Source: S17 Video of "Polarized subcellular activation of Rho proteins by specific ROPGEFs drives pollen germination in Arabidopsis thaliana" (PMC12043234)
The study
The authors film living Arabidopsis thaliana pollen grains placed on solid germination medium (with 24-epibrassinolide, 22 °C) and ask which ROPGEFs act in pollen germination, and where these proteins and the small GTPases they activate (ROPs) are located in the grain.

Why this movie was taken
It is one of three movies showing the pollen-expressed ROPs (ROP1, ROP3, ROP5). Here ROP5 is fused to the yellow fluorescent protein mCitrine and expressed from its own promoter (label Rop5p::mCit-ROP5). Yellow shows where the ROP5 protein is, whether active or inactive; it is not a sensor of activity. The plant background of this line is not stated. Single panel, one grain, confocal microscope, drift-corrected. Images about 30 s apart; the printed clock runs from -15.0 to 5.0 min, relative to a reference time point chosen by the authors. Scale bar 10 µm.

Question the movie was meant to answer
How is ROP5 distributed in the pollen grain over time, and does its distribution change, and if so where and when?

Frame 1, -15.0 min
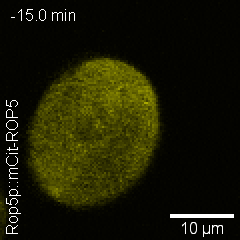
This Arabidopsis pollen grain is still ungerminated, and its ROP5 is spread through the cytoplasm with no clear polar domain. The grain is essentially one large vegetative cell carrying the sperm cells inside a tough wall. To germinate, it must choose one site on its plasma membrane, direct secretion there and push out a tube. From other work, ROPs are molecular switches for this polarity: ROPGEFs load them with GTP, GAPs promote hydrolysis back to the GDP form, and GDIs can hold inactive ROP in the cytosol. Lipid tails let ROPs sit on the plasma membrane, where active ROP steers actin and exocytosis. The mCitrine fusion shows where the ROP5 protein is, so the movie asks whether, where and when the pool redistributes.

At present the plump, oval grain, about 19 by 24 µm and probably hydrated, has a smooth outline with no bulge or tube. mCit-ROP5 fills most of the interior but unevenly: one end and its adjoining flank are about 1.4 times the grain average and roughly twice the dimmest belt, yet there is no sharp line or patch at the cell edge. That unevenness could reflect cytoplasm thickness or the optical section as much as early polarity. The dimmer interior patches are probably organelles or vacuoles that exclude ROP5, though this marker cannot identify them.

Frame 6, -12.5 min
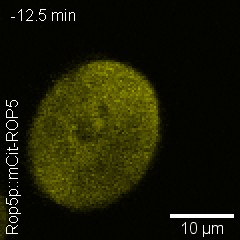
The grain has not visibly committed to a germination site: mCit-ROP5 is still a cytoplasmic pool, with no patch or line at the cell edge and no bulge in the outline. The enrichment at one end and its adjoining flank has persisted for 2.5 min, so it is not noise. It grades smoothly into the interior rather than hugging the plasma membrane, which still fits thicker or less vacuolated cytoplasm better than ROP5 recruited to a polar domain.

What does change is the inside. A ROP5-poor, roundish region about 3 µm across near the grain centre becomes better defined, and a smaller one appears beside it, with ROP5-containing cytoplasm between them. Organelles are probably shifting through the optical plane, as expected in a metabolically active, hydrated grain. Small vacuoles, the vegetative nucleus or the sperm cells could each exclude ROP5 this way; slight focus drift could also contribute.

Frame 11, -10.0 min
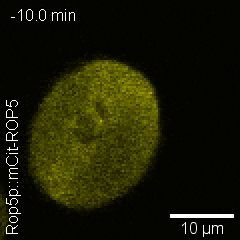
The grain remains unpolarised: ROP5 is still a cytoplasmic pool, with no accumulation along the plasma membrane and no bulge, five minutes into the recording. The richer end keeps its gradual inner border, and the opposite end also carries a weaker ROP5-rich zone. Two rich zones separated by a dimmer belt suggest uneven cytoplasm packing more than a single chosen germination site, although a later site at the richer end is not excluded.

Near the centre, the two ROP5-poor bodies stay close together, with a thin strand of ROP5-containing cytoplasm between them. The smaller now appears as a narrow slit, but their sharpness comes and goes, so I would soften my earlier reading of shifting organelles: these are probably lasting structures that wobble slightly in and out of the optical section. The vegetative nucleus and associated sperm cells are plausible candidates, but vacuoles remain possible without a nuclear or membrane marker.

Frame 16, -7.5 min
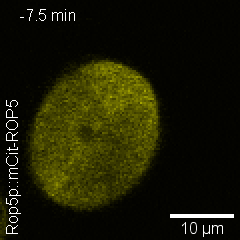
The grain still shows no polarity in its ROP5. The protein stays in a cytoplasmic pool with no membrane patch and no bulge, so any recruitment by ROPGEFs is either yet to begin or too small to stand out from this pool. The two ROP5-rich zones keep their places at opposite ends, the stronger one still grading inward, as uneven cytoplasm would.

The interior has rearranged. The slit-like ROP5-poor body blurs within the first minute and is no longer distinguishable from about -8.5 min. Its larger neighbour shrinks to a spot roughly 2 µm across, which remains near the grain centre. My earlier idea of two structures merely wobbling through focus now fits the slit less well: it has probably moved or turned out of the optical section, or, if it was a vacuole, changed shape. Cytoplasmic movement driven by actin could do this, but a single plane cannot separate these options.

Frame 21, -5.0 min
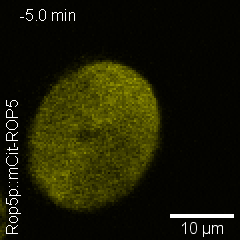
The grain is still unpolarised with five minutes left to the authors' reference point. ROP5 remains a cytoplasmic pool, with no patch or continuous line at the plasma membrane and no bulge. The richer end and flank and the weaker opposite zone keep their places, and the richer end still fades gradually inward. Such a stable pattern gives no sign of ROP5 building up at a germination site. It does not show that signalling is silent, because the fusion cannot report GTP loading, and a small recruited fraction could be hidden by the cytoplasmic pool.

The ROP5-poor body near the centre persists throughout, its outline varying until it looks more elongated at -5.0 min, roughly 3 by 1.5 µm. Its persistence suggests a real compartment that excludes ROP5, probably turning or changing shape within the cytoplasm, although slight focus drift and noise could give the same variation. Its identity remains open.

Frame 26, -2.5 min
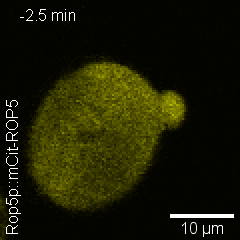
The grain is germinating: the vegetative cell has broken through at one site on the ROP5-richer flank and is pushing out a tube. The flank yields with acceleration, having moved out by about 0.5 µm at -3.5 min and forming a pointed nub nearly 2 µm long at -3.0 min; within the next 30 s it gains about 2.5 µm more, swelling into a rounded bulge about 6 µm wide and 4 µm long with a slightly narrower neck. So rapid an acceleration suggests that turgor forced the cell out once the wall yielded locally; a turgor-driven bulging phase has been proposed for Arabidopsis pollen (PMC4404733). The outline is smooth, with no signal outside it, so nothing yet indicates bursting.

No distinct ROP5 patch marks the site beforehand: the cell edge there does not brighten relative to the cytoplasm beneath it, so any earlier recruitment was too small to see. mCit-ROP5 now fills the bulge and is brighter there than in the adjoining cytoplasm, but forms no sharp line at its membrane. Dense, organelle-poor cytoplasm flowing in could explain this, as could early ROP5 recruitment. The tube emerges on the shoulder of the rich zone rather than at its brightest part, which makes my cytoplasm-packing reading of the flank less secure without proving that ROP5 chose the site.

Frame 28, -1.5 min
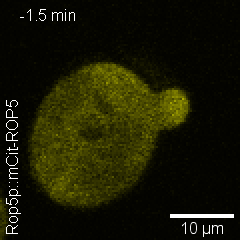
The young tube has almost stopped advancing, and the cell is now losing ROP5 to the outside. Its apex gains about 0.6 µm in the first 30 s and hardly anything in the next, compared with about 2.5 µm in the 30 s before, while the neck broadens to about 6 µm. The first push probably released stored turgor through a locally yielding wall.

Up to -2.0 min mCit-ROP5 in the bulge brightens as it fills, richest well behind the apical edge with no sharp line at the membrane, so dense cytoplasm explains it as well as ROP recruitment. By -1.5 min mCit-ROP5 has fallen by about 13% across the grain and by a similar amount in the bulge. At the same moment a haze appears outside the grain along the flank beside the neck, and the signal of the surrounding medium rises slightly far from the cell. Signal lost inside and gained outside together fit a leak of cytoplasm, probably near the neck, better than a focus shift. The bulge stays intact, so this is not an outright burst.

Two ROP5-poor bodies are also distinct again, the central one and an oblique slit nearer the tube, consistent with compartments re-entering the section or with the cytoplasm being displaced.

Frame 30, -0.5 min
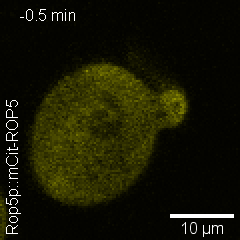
The cell keeps losing cytoplasm for another half minute and then the loss levels off, while the young tube stalls. By -1.0 min the grain's mCit-ROP5 is about a quarter below its -2.0 min level, and it falls little more by -0.5 min. The rich end, the germination-side flank and the bulge lose about 40%, the opposite end about a quarter, as expected if material escapes near the neck. The grain's outline shrinks by about 4% in area and its apex sits about 0.4 µm further back. The haze is strongest at -1.0 min, spread along the flank and over the bulge, and slightly weaker at -0.5 min. Falling turgor from this leak would explain the stall; a focus shift alone would not brighten the medium.

The inside is displaced too. The ROP5-poor central region shifts a few micrometres toward the tube. A ROP5-poor body about 1-2 µm across enters the base of the bulge by -1.0 min, and a smaller one lies just behind the apex at -0.5 min, probably vacuoles or other organelles carried from the grain. The dimmed bulge now shows mCit-ROP5 as a crescent peaking about 1 µm behind the front edge. That may simply be cytoplasm squeezed around these bodies; a thin apical membrane domain is possible but not resolved.

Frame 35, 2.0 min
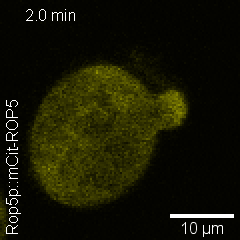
The young tube is still stalled, but the leak has stopped or become very small and the tube's contents are sorting into a front-rich pattern. Across the authors' zero point the grain's mCit-ROP5 holds steady, its outline shrinks no further, the haze fades slowly and the medium drifts back toward its earlier darkness. Probably the breach sealed, leaving the cell alive but with less cytoplasm in view; the lost ROP5 is not regained.

The apex gains no measurable length in these 2.5 min. The small ROP5-poor body behind the apex fades from view within the first minute or so, while the one at the bulge base stays until about 1.0 min and then weakens. By 2.0 min mCit-ROP5 forms a broad cap across the front of the bulge, with a dimmer base and neck, and the cap is brighter although the grain behind it is not. The cap is 2-3 µm deep, too thick for a plasma-membrane domain alone. Organelle-poor cytoplasm, or secretory vesicles carrying some ROP5, could build it; recruitment by ROPGEFs remains possible but unproven. Within the grain, the ROP5-poor bodies near the centre lose definition and the cytoplasm between them becomes patchier, so the interior is probably still rearranging.

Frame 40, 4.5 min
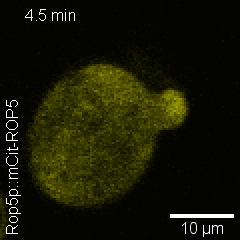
The young tube is still not lengthening, its apex staying within a few tenths of a micrometre of its 2.0 min position, but the cell keeps concentrating ROP5 in its front. The cap brightens gradually, by about a fifth, while the grain average rises by only about 5%, and it fills in to a rounded mass about 4 µm across, peaking roughly 1.5-2 µm behind the apical edge, with a dimmer base. An interior peak fits dense cytoplasm or vesicles carrying ROP5 better than a plasma-membrane domain, though a thin recruited layer could be hidden beneath it. Secretory material may be gathering before growth resumes: in other Arabidopsis grains a vesicle-associated protein accumulates at the distal end of the bulge during a slow phase before rapid elongation (PMC4404733). No growth shows that here yet.

Inside the grain, the ROP5-rich zone on the germination side stands out more from about 3.0 min and extends toward the tube's neck, so cytoplasm is probably packing toward the tube. The central ROP5-poor area persists with a ragged outline. The outside haze thins slightly while the grain and bulge lose nothing more, so the earlier leak has not resumed.

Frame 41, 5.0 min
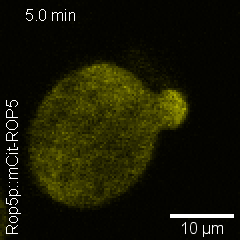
The young tube ends the movie still stalled, with no measurable apical advance in this half minute, and its ROP5 remains concentrated in the front. The cap is slightly brighter than at 4.5 min and reaches a little further round the shoulder, but its profile from the edge inward keeps the same shape: mCit-ROP5 still peaks about 1.5-2 µm inside and falls toward the membrane. No apical plasma-membrane domain has therefore formed that this movie can resolve, and dense cytoplasm or vesicles remain the better fit, though a thin recruited layer could be masked.

Elsewhere in the grain, the ROP5-rich zone near the neck and the ragged central poor area persist, and the outside haze stays faint.

Over the whole recording, ROP5 was a cytoplasmic pool with no resolved patch before emergence. Emergence was followed by a leak that cost the grain about a quarter of its visible ROP5, and the remaining protein then concentrated in the tube front. Whether that ROP5 is active, or drives later growth, remains unanswered here.

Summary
An Arabidopsis pollen grain germinates by breaking through its wall at one site and directing secretion there. From other work, ROPGEFs activate ROPs at the plasma membrane, and active ROPs guide actin and exocytosis. From -15.0 to about -4.0 min, this grain kept ROP5 as an uneven cytoplasmic pool, richer at one end and its adjoining flank, around shifting ROP5-poor bodies, probably organelles or vacuoles. The flank then yielded with acceleration: a nub nearly 2 µm long at -3.0 min became a bulge about 4 µm long at -2.5 min. Stored turgor acting on a locally yielding wall probably drove this. Between -2.0 and -1.0 min the grain lost about a quarter of its mCit-ROP5 signal, mostly on the germination side, while a haze appeared beside the neck and the medium brightened, so the cell leaked cytoplasm. The loss levelled off by -0.5 min without an outright burst. The apex gained about 0.6 µm to -2.0 min, retreated about 0.4 µm by -1.0 min and then stayed put through 5.0 min. ROP5 in the bulge dimmed with the leak, then gathered into a broad front cap by 2.0 min, which brightened by 4.5 min and kept its shape at 5.0 min.

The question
The movie answers this partly. ROP5 is cytoplasmic and uneven before germination; the frames up to -3.5 min show no resolved membrane patch, although the tube later emerges on the shoulder of the richer zone. Its distribution changes clearly only with emergence: ROP5 fills the bulge and exceeds the adjoining cytoplasm at -2.5 min, falls across the cell during the leak, then concentrates across the tube front from 2.0 to 5.0 min, rising there much more than in the grain. The cap peaks 1.5-2 µm inside the apex, so it does not establish plasma-membrane recruitment; dense cytoplasm or vesicles could produce it. A small membrane fraction before emergence could be hidden by the cytoplasmic pool. One grain, in one optical plane and after a leak, cannot show how typical this is, and the fusion does not report ROP5 activity.

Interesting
First, the leak followed emergence by about a minute and coincided with the stall. Interior loss, a haze and a brighter medium occur together, so I am fairly confident of the leak, less so of its exact site. The new tip may be weakest before secretion has reinforced it; bursting soon after germination has been proposed to be turgor-driven (PMC4404733). Varying medium osmolarity, lowering laser exposure and an external membrane-impermeant dye would test this.

Second, the tube stalled for over six minutes. Falling turgor could explain it, but a slow bulging phase of about 12 min is normal in other Arabidopsis grains (PMC4404733). Filming longer would show whether this cell resumes growth.

Third, ROP5 rebuilt at the tube front without elongation. The cell may be re-establishing polarity before growth resumes. I am confident of the redistribution, but not its cause. Free mCitrine, a membrane dye, a vesicle marker and an active-ROP sensor could separate recruitment from cytoplasm or vesicle packing.

